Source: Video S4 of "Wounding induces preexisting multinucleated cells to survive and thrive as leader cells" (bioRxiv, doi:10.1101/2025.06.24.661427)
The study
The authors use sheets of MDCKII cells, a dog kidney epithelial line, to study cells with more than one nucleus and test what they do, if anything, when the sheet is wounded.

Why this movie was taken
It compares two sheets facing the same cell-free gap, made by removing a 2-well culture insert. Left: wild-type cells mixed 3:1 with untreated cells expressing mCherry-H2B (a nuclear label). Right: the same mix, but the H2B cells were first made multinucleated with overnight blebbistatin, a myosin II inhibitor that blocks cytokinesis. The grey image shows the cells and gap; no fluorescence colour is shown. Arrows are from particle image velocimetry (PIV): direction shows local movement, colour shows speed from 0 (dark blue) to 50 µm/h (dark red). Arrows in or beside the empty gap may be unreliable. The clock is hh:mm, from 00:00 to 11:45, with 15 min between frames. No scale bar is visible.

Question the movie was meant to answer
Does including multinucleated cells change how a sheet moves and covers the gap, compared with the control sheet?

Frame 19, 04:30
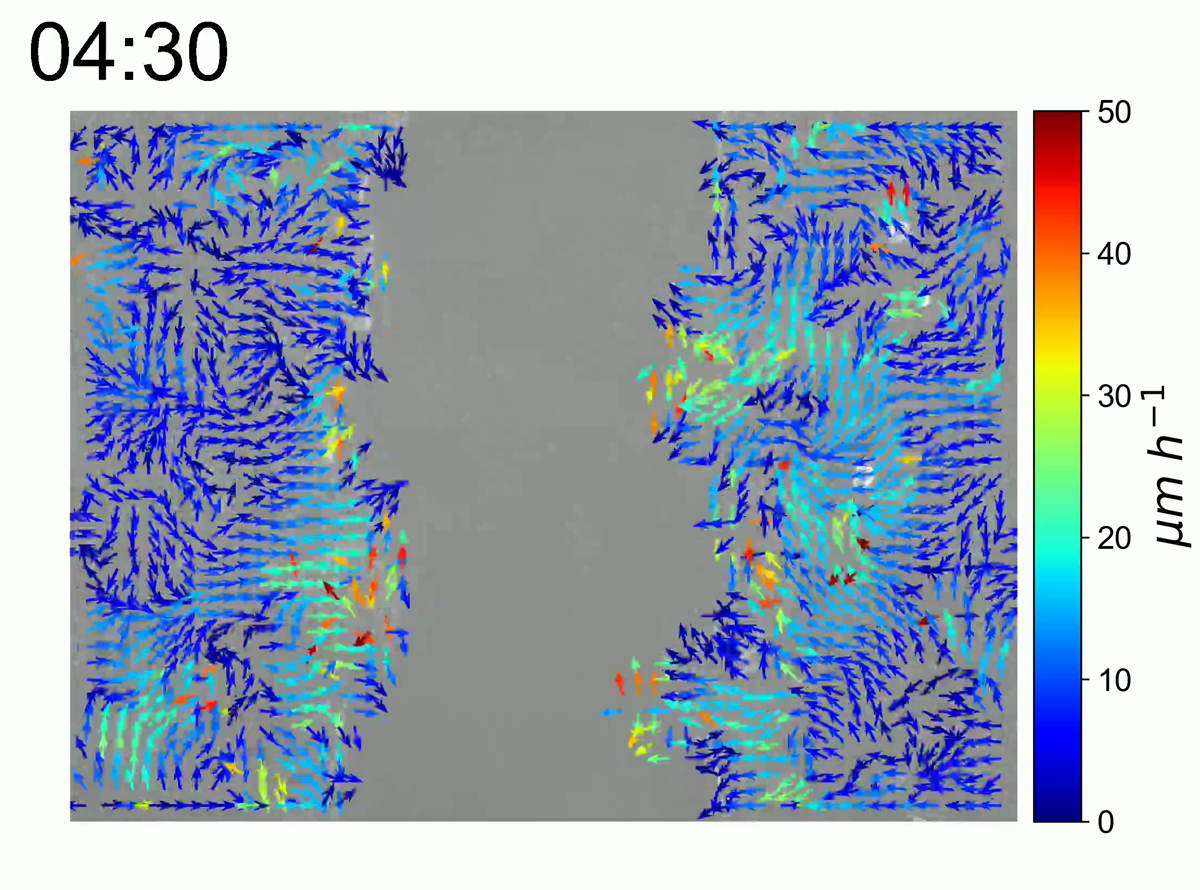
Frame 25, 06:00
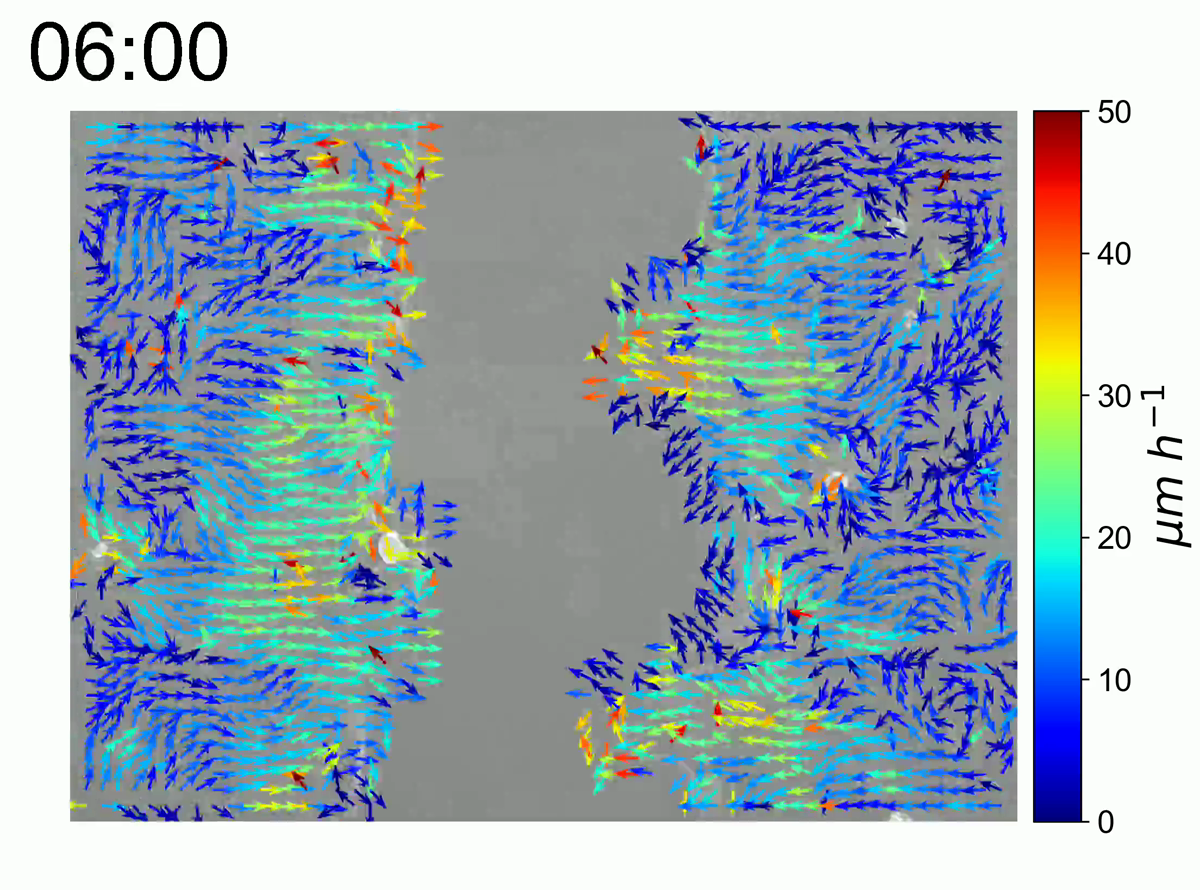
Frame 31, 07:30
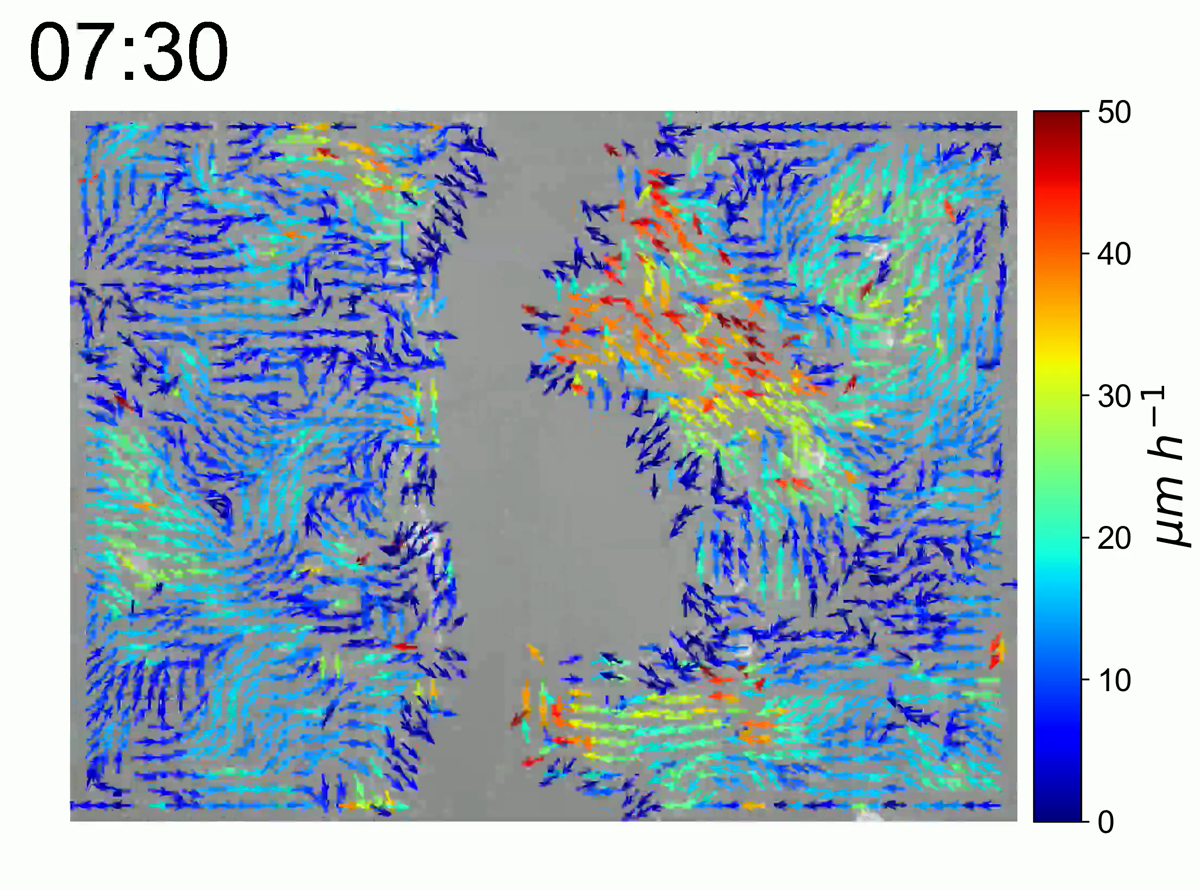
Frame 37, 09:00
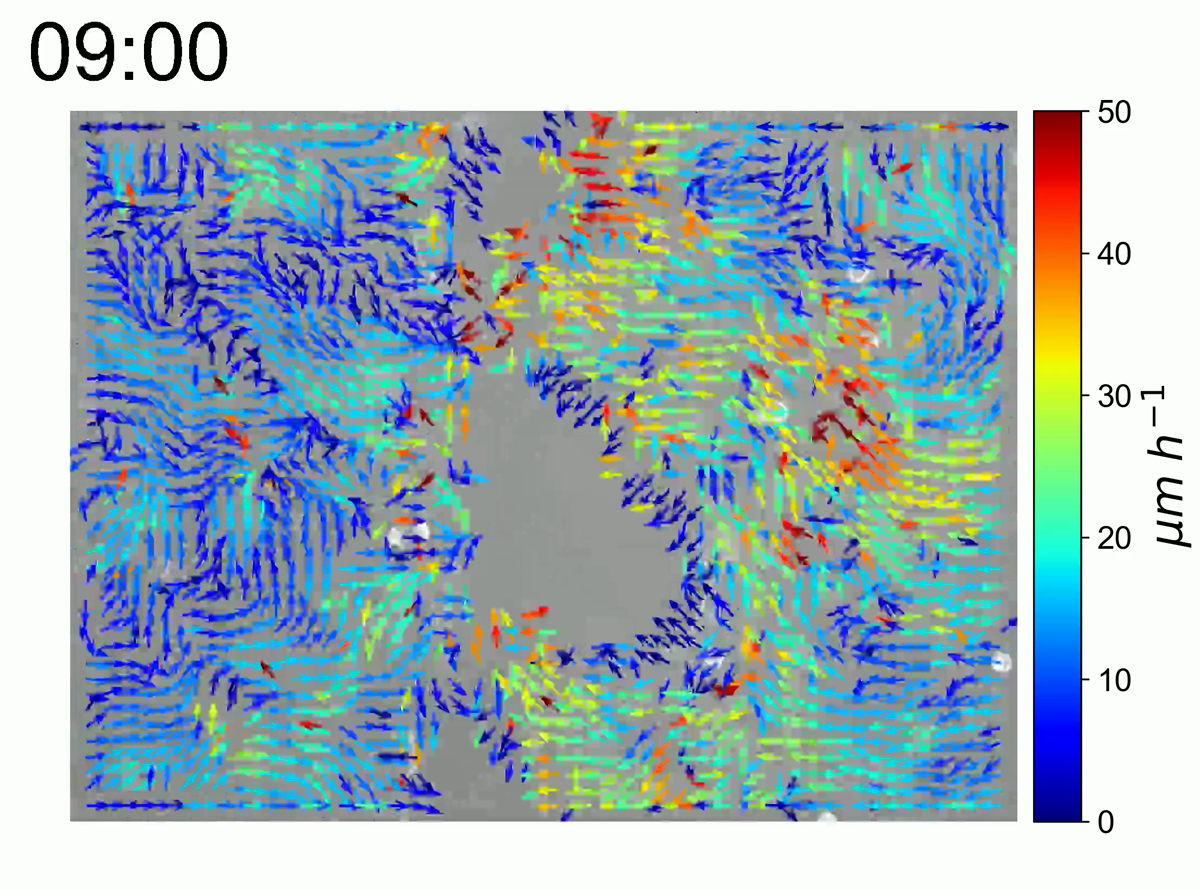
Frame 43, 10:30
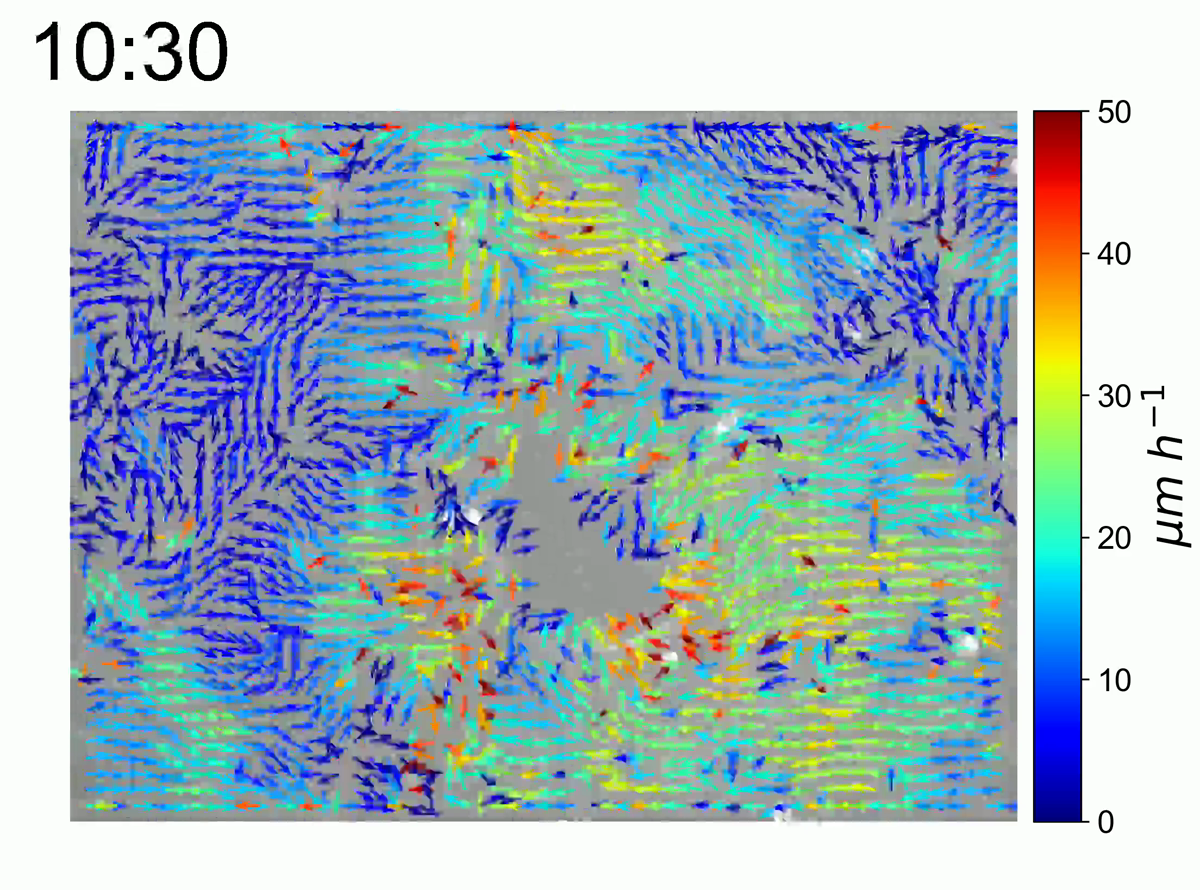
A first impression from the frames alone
A recessed margin stays nearly pinned for hours while tissue behind it flows fast. Seen: the margin between the fingers barely advances from about 06:00 to 09:30, though nearby rows reach about 20-35 µm/h by 08:45-09:00 and partly stream obliquely or along the edge. A fast patch had already sat behind this stretch around 03:30-04:30 without producing a finger there. Inference: either cells are diverted sideways into the fingers, or they crowd behind the recess, or a taut marginal actomyosin cable resists protrusion. These predict different density and flow divergence. A concave edge is where cable tension would be expected to help closure, so the long delay is unexplained. Velocity behind an edge is therefore a poor proxy for coverage here.

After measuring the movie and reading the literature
A notch between cell fingers lags, then releases
In one field of healing kidney cells, the edge between two advancing fingers crept at about 5 µm/h for over three hours while cells behind it moved faster in other directions, then sped up about four-fold as the fingers met the opposite sheet; parts of the opposite control edge were as slow.

When an epithelial sheet advances as fingers, the edge between them usually lags. The question is whether this notch stalls while tissue behind it keeps flowing, and why. First, the limits: this is one notch in one movie; no other movie shows the assay (0 of 3), and actin, myosin, density and nuclear tracks cannot be tested from this file.

The slow margin is real. It moved at about 5-6 µm/h from 05:15 to 09:30, against 22-24 µm/h for the fingers, and then at 23-26 µm/h. The raw phase panels of the same field, Fig 3F, agree by eye: about 13 µm in three hours, against about 100 µm for upper fingertip nuclei.

Two measurements narrow the claim. The flow was not fast for hours: median 12-13 µm/h until 06:45, 7 at 07:30, and 16-18 from 08:15 to 09:30. And the stall is not peculiar to the notch: 2 of 11 row bins of the opposite control edge were as slow, and one control stretch also paired a slow margin (3.5 µm/h) with faster tissue (13.9 µm/h). Local speed is a poor guide to coverage, but not only in concave places.

Behind the notch, tissue moved along the edge, first toward the lower finger (2 of 2 sampled frames), then toward the upper one (4 of 4). The flow converged in 7 of 7 frames up to 06:45, spread in 5 of 5 frames at 07:15-08:15, and converged again in 5 of 5 frames from 09:15. The spreading phase is weak, at the 97th percentile of overlapping boxes. Neither diversion nor crowding alone fits. Release came as the fingers reached the opposite sheet: a coincidence in time, with cause untested. A marginal cable is plausible from the bright arc only.

The paper shows the notch but marks only the leaders, and averages speed over sheets. Leader territories and concave cables in MDCK are known (PMC6110746; PMC4510701). In designed gaps concave edges advance fastest; here the concave part waits between spontaneous leaders.

One lead remains, at low probability. About 8 labelled nuclei lie near the stalled notch in 2 of 2 panels. If they are multinucleated and stay put, being multinucleated at the wound is not enough to lead. Neither condition is shown. Deciding test: track labelled nuclei in the authors' nine raw fields, scoring edge curvature, distance to the nearest leader, and protrusion.

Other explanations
1. Taut marginal cable as main brake (0.35; overlaps with the best explanation): for, smooth bright arc and nuclei elongated along it in Fig 3F; cables at concave MDCK edges are known (PMC4510701). Against, concave edges advance fastest in that paper. Myosin not imaged. 
2. Crowding (0.25): for, convergence in 7 of 7 frames 22-28 and 5 of 5 frames 38-42; against, divergence in 5 of 5 frames 30-34. Density not measured. 
3. No special stall: the notch moves at an ordinary leaderless-edge speed and only the fingers are unusual (0.45; compatible with the best explanation): for, 2 of 11 control row bins as slow and a control stretch with the same mismatch; against, facing control rows about 10 µm/h over frames 22-36. 
4. Overlay artefact (0.05 for the slow margin): against, raw Fig 3F. The dark-blue edge arrows may be artefact (0.3). 
5. Debris or dying cells anchoring the notch (0.2): a bright body beside it in 3 of 3 late panels; debris also lies elsewhere. 
6. Lack of labelled cells at the notch (0.05): against, about 8 labelled nuclei near it by eye in 2 of 2 panels.

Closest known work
Nearest opened: PMC4510701 (Ravasio 2015; passages). MDCK gaps of set curvature have cables at concave edges and lamellipodia at convex ones. Same: smooth concave arc, protrusive tips. Differs: there concave edges advance fastest and convex parts wait; here the concave part waits between spontaneous fingers. PMC6110746 (opened, passages): a leader's pull prevents other leaders in its territory. Same: no new leader between fingers. Differs: no notch stall and release in the passages read. PMC12527913 (opened, passages): purse-string movement at concave edges. Reffay 2014 is from memory, seen only as a citation, not opened. Left as new: only the timed stall, flow sequence and release in one field with labelled nuclei at the notch.

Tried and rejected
Pure overlay artefact (raw panels confirm the slow margin). Diversion alone and crowding alone (divergence changes sign twice). The view that a cable on a concave edge makes the delay unexplained: finger pull and leader territory can account for it. A stall unique to the notch: control row bins as slow, 2 of 11. First arrow decoder gave wrong signs; corrected, then tested. Finger values in frames 37-39 discarded: the gap had closed there.

